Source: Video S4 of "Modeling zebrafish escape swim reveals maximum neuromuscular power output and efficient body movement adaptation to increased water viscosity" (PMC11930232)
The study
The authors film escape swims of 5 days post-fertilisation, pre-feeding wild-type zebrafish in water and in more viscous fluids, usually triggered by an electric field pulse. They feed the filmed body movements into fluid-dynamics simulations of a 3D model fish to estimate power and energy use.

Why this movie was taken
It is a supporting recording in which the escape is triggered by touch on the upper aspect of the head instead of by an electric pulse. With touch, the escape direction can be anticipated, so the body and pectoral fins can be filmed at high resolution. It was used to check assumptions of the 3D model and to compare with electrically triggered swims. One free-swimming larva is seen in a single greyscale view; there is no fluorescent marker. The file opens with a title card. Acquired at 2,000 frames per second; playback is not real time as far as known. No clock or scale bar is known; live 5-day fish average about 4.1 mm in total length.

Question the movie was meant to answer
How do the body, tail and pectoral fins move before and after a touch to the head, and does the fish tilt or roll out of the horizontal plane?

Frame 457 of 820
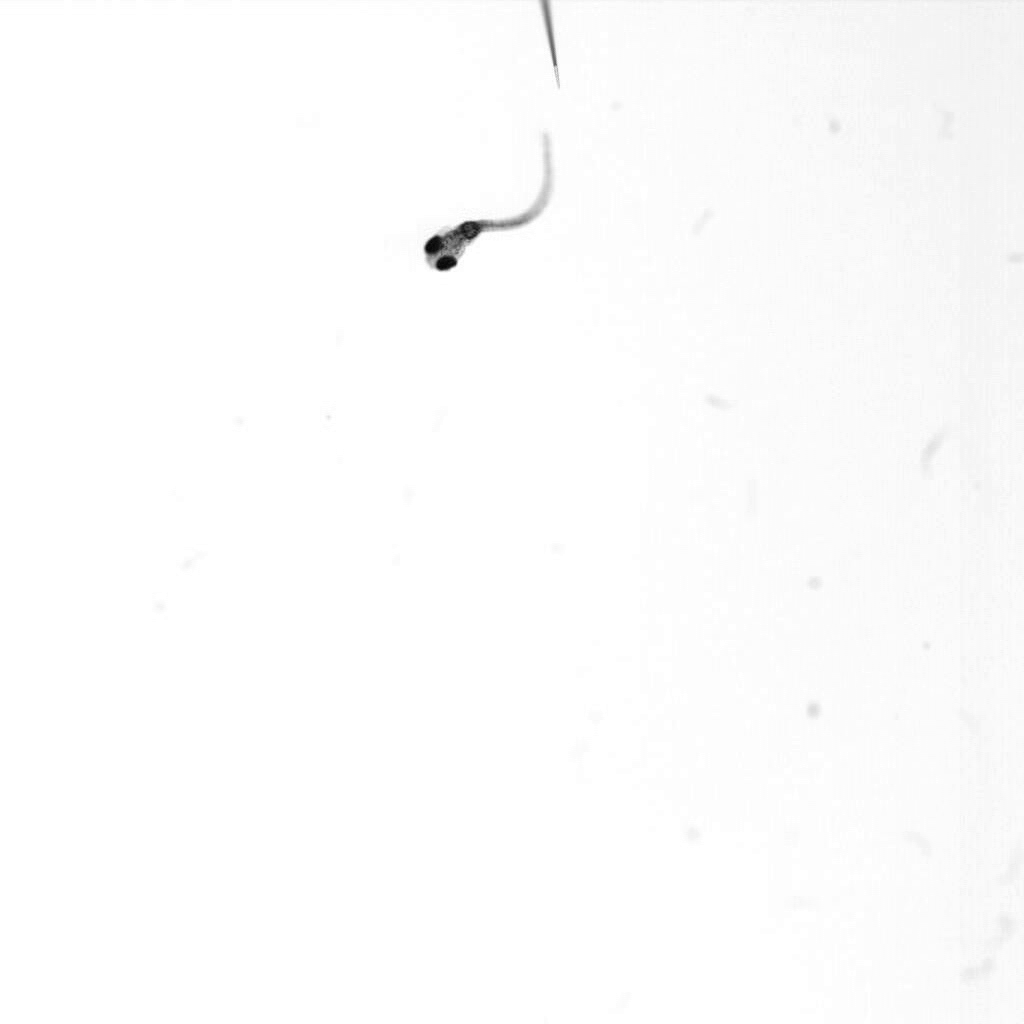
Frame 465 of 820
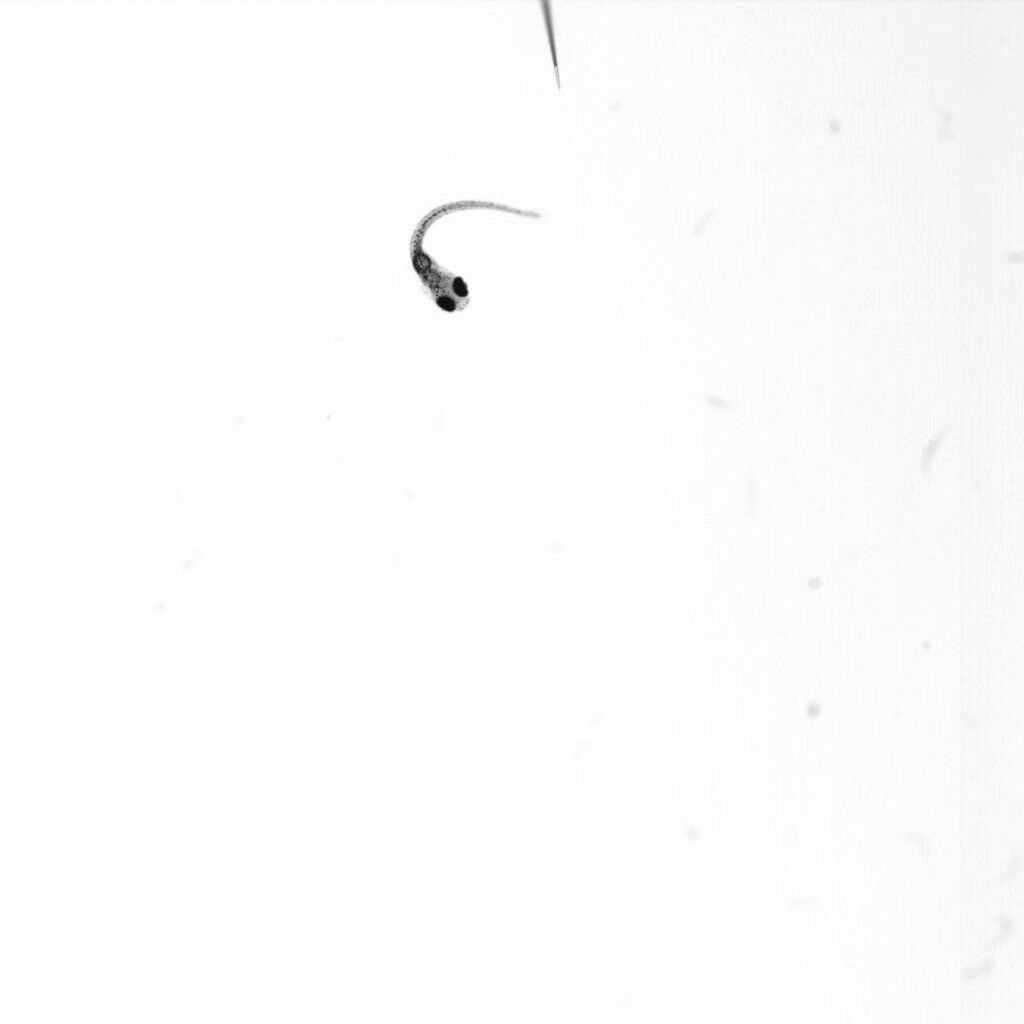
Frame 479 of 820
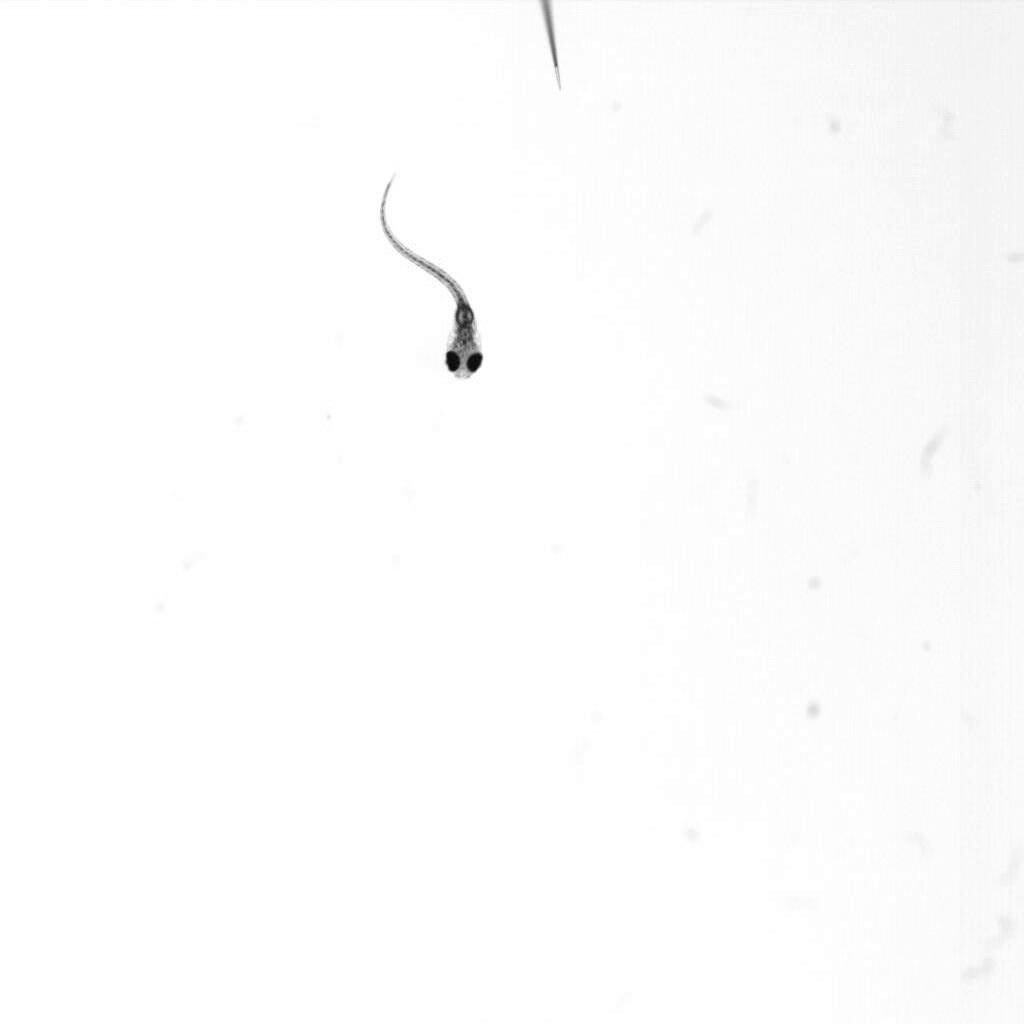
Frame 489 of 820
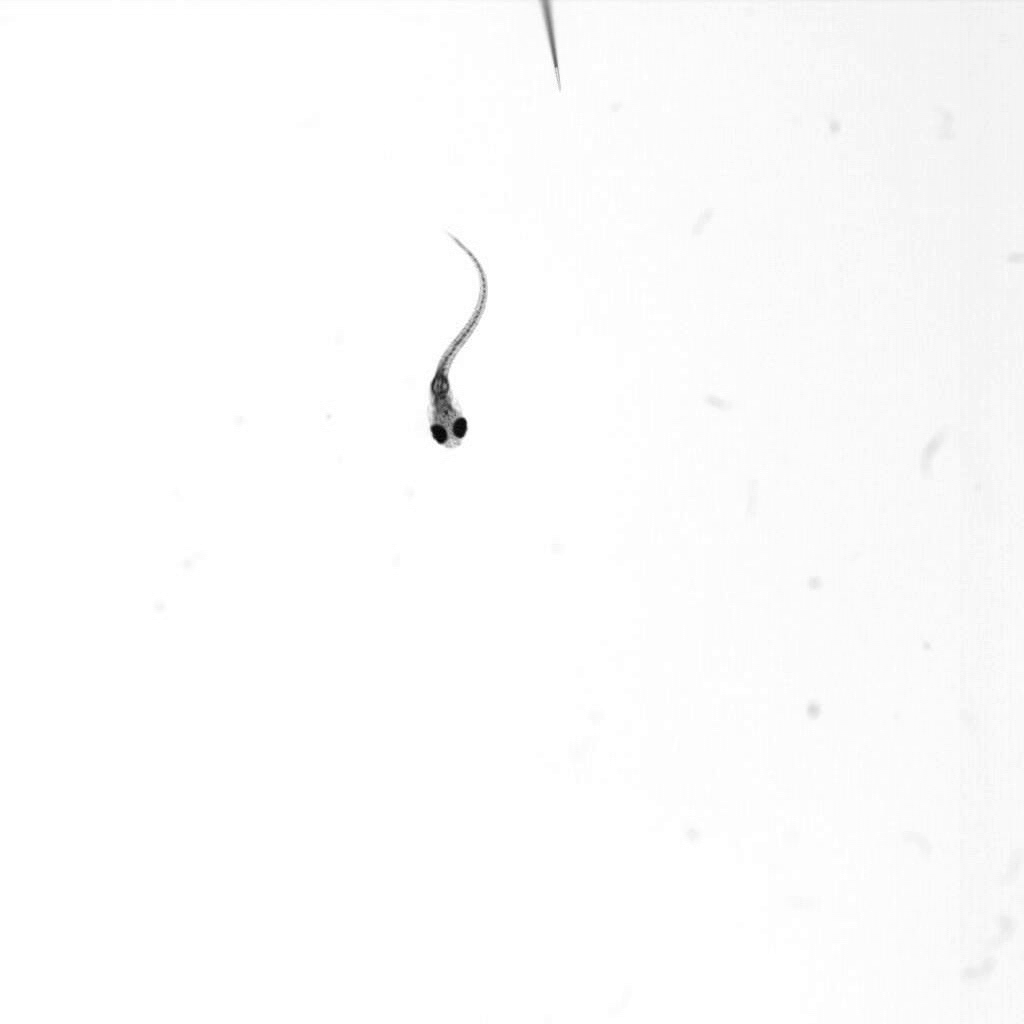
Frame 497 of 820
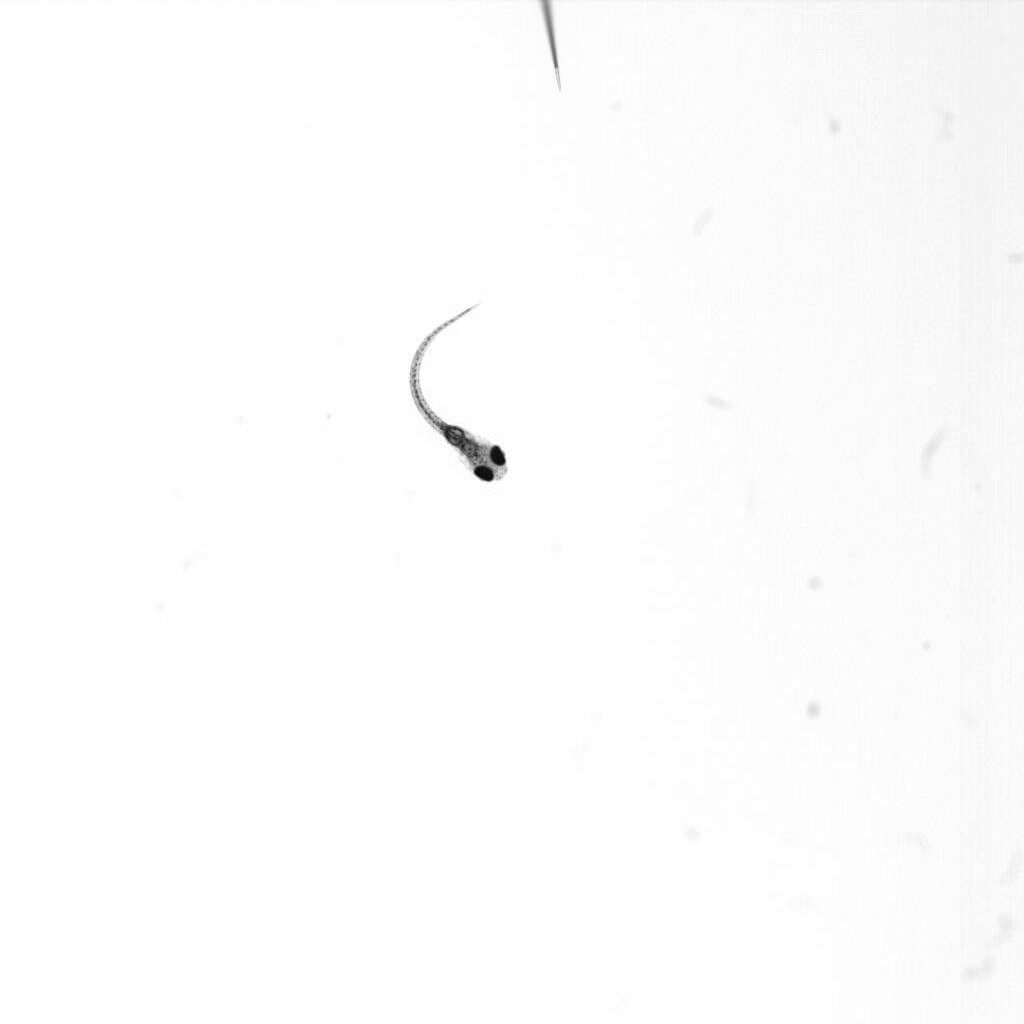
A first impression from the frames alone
The trunk twists about its long axis while the head stays level at escape onset. Seen: the single midline pigment row splits into two and the trunk looks broader from just before the turn (clear at 421), and again in the counter-bend (445), while both eyes stay about equally exposed. Inference: the trunk rolls relative to the head, so the most powerful strokes contain torsion that a purely planar bending model would leave out. The caption excludes only roll that causes significant vertical deviation, so this does not contradict it. Unequal recruitment of dorsal and ventral muscle, inertia, or a push from the probe could each cause it.

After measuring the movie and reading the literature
Touched fish larva rolls; early twist unsettled
In this one filmed escape, a fish larva touched on the head rolled by roughly 35 to 40 degrees in three separate episodes; bending in a tilted plane explains most of the difference between head and trunk, but in the first few frames of the turn the head lags the trunk more than that model predicts.

No side view exists, so roll and twist cannot be separated directly; what follows is one fish, one escape, one camera.

A zebrafish larva has a pigment row along its back and another along the lower edge of its trunk muscle (paper's Fig. 1C). Seen from above in a level fish they overlap. If the trunk rolls they separate, and the trunk, taller than broad, looks wider.

The first reader saw this correctly. In the straightened fish the rows are superimposed before the touch, split by 6 px at frame 419 and 9 px at 421, merge at 437-441, split at 445-455, merge through the next beats, and split with opposite sign from 537 into the glide: three episodes. Lateral bending is not the cause: 27 of 38 strongly bent frames show no split, while some nearly straight ones do. With a height borrowed from Fig. 1C, the peaks are roughly 35-40° of roll.

Two details fail. Roll does not precede the turn; both start in the step 415-417. And the head is not simply level: the eyes approach by about 5% at 421 and 10% at 445, and head pigment shifts sideways at 445-449.

The head does look less rolled than the trunk. A fish bending in its own tilted plane would give this without twisting: a segment along the tilt axis looks rolled, one across it looks level but pitched. This model fits within 4° rms in 3 of 6 C-bend, 6 of 7 counter-bend and 38 of 38 late frames, and beats a linear twist in 5 of 6, 7 of 7 and 23 of 38. At 425-427 the eye-to-bladder distance shortens from 41 to 33-34 px, near the predicted pitch. At 443-449 the trunk alone predicts head roll within 2°.

Against it, at 419-425 the trunk alone predicts more head roll than seen in 4 of 4 frames (for example 44 against 17° at 421), the head shows little pitch at 421, and the fit is poor at 425 and 429 (7.6 and 9.9°). At 451-455 the head is overpredicted by 6-10°. A brief head-trunk twist at onset therefore stays open, though the eye measure is weak at small angles and extrapolating from a nearly straight trunk is unstable.

Roll in larval fast starts is known: up to about 30° at 3 days (PMC4713831). The source paper says larvae roll and pitch in the C-bend, but does not measure it here; Fig. S3 panels 5 and 9 show the two-rowed trunk unremarked. Other movies are too coarse. The muscular, inertial or probe cause is untested.

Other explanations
1. True twist with the head lagging the trunk at C-bend onset (419-425): supported by the 4 of 4 overpredicted head angles and little head pitch at 421; against - eye distance is insensitive at small angles, the probe overlaps the right eye at 419, trunk-only extrapolation is ill-conditioned when the trunk is nearly straight. Some twist there: about 0.25. Twist as the explanation of the counter-bend: about 0.05.
2. Lateral bending of a level fish: refuted by 27 of 38 strongly bent frames without a split; <0.02.
3. Parallax, focus, splices: split appears within 2-4 frames at nearly the same place and later reverses sign; no repeated frames found. Blur does affect 449-459. <0.03.
4. Probe push: possible contributor in 1 of 3 episodes (probe over right eye), about 0.3; the head is well away from it in the other 2.
5. Unequal dorsal/ventral muscle drive or inertia as cause: untested.

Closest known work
PMC4713831 (opened): three-camera tracking of one 3-dpf zebrafish fast start, pitch up to about 15° and oscillating roll up to about 30° during the start. Same: larval zebrafish fast start with large roll. Differs: age, camera number, and the model assumes no twist while noting the body may twist. Left as new: only that this 'planar' example movie contains such roll, and an unsettled head-trunk lag at 419-425. PMC12858796 (opened): out-of-plane bending from top and side views; roll in escapes not found in passages read. PMC7481021 (opened): 3D bending moments; no twist in passages read. Abstracts only: PMC10006170 (posture after roll tilt), PMC7481709 (sea-snake torsion), PMC12813669 (helical muscle fibres). Source ref 52 not opened.

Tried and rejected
Eye area and width as head-roll measures (probe over right eye, thresholding); head-dot centroid (noisy, probe bias). Frames 431-435 dropped (tail meets head). Traces at 443-447 run into the probe at the tail end, so lengths and the rearmost value at 443 are unreliable. Traced length fell from about 219 to 200 px (425) and 181-183 px (453-455), but tail clipping may contribute. Late-glide averages failed (nan); the fit in a check stopped at frame 581 and was replaced by a check (51 frames). The late fit's sign was set by hand from the row order and does not affect rms.

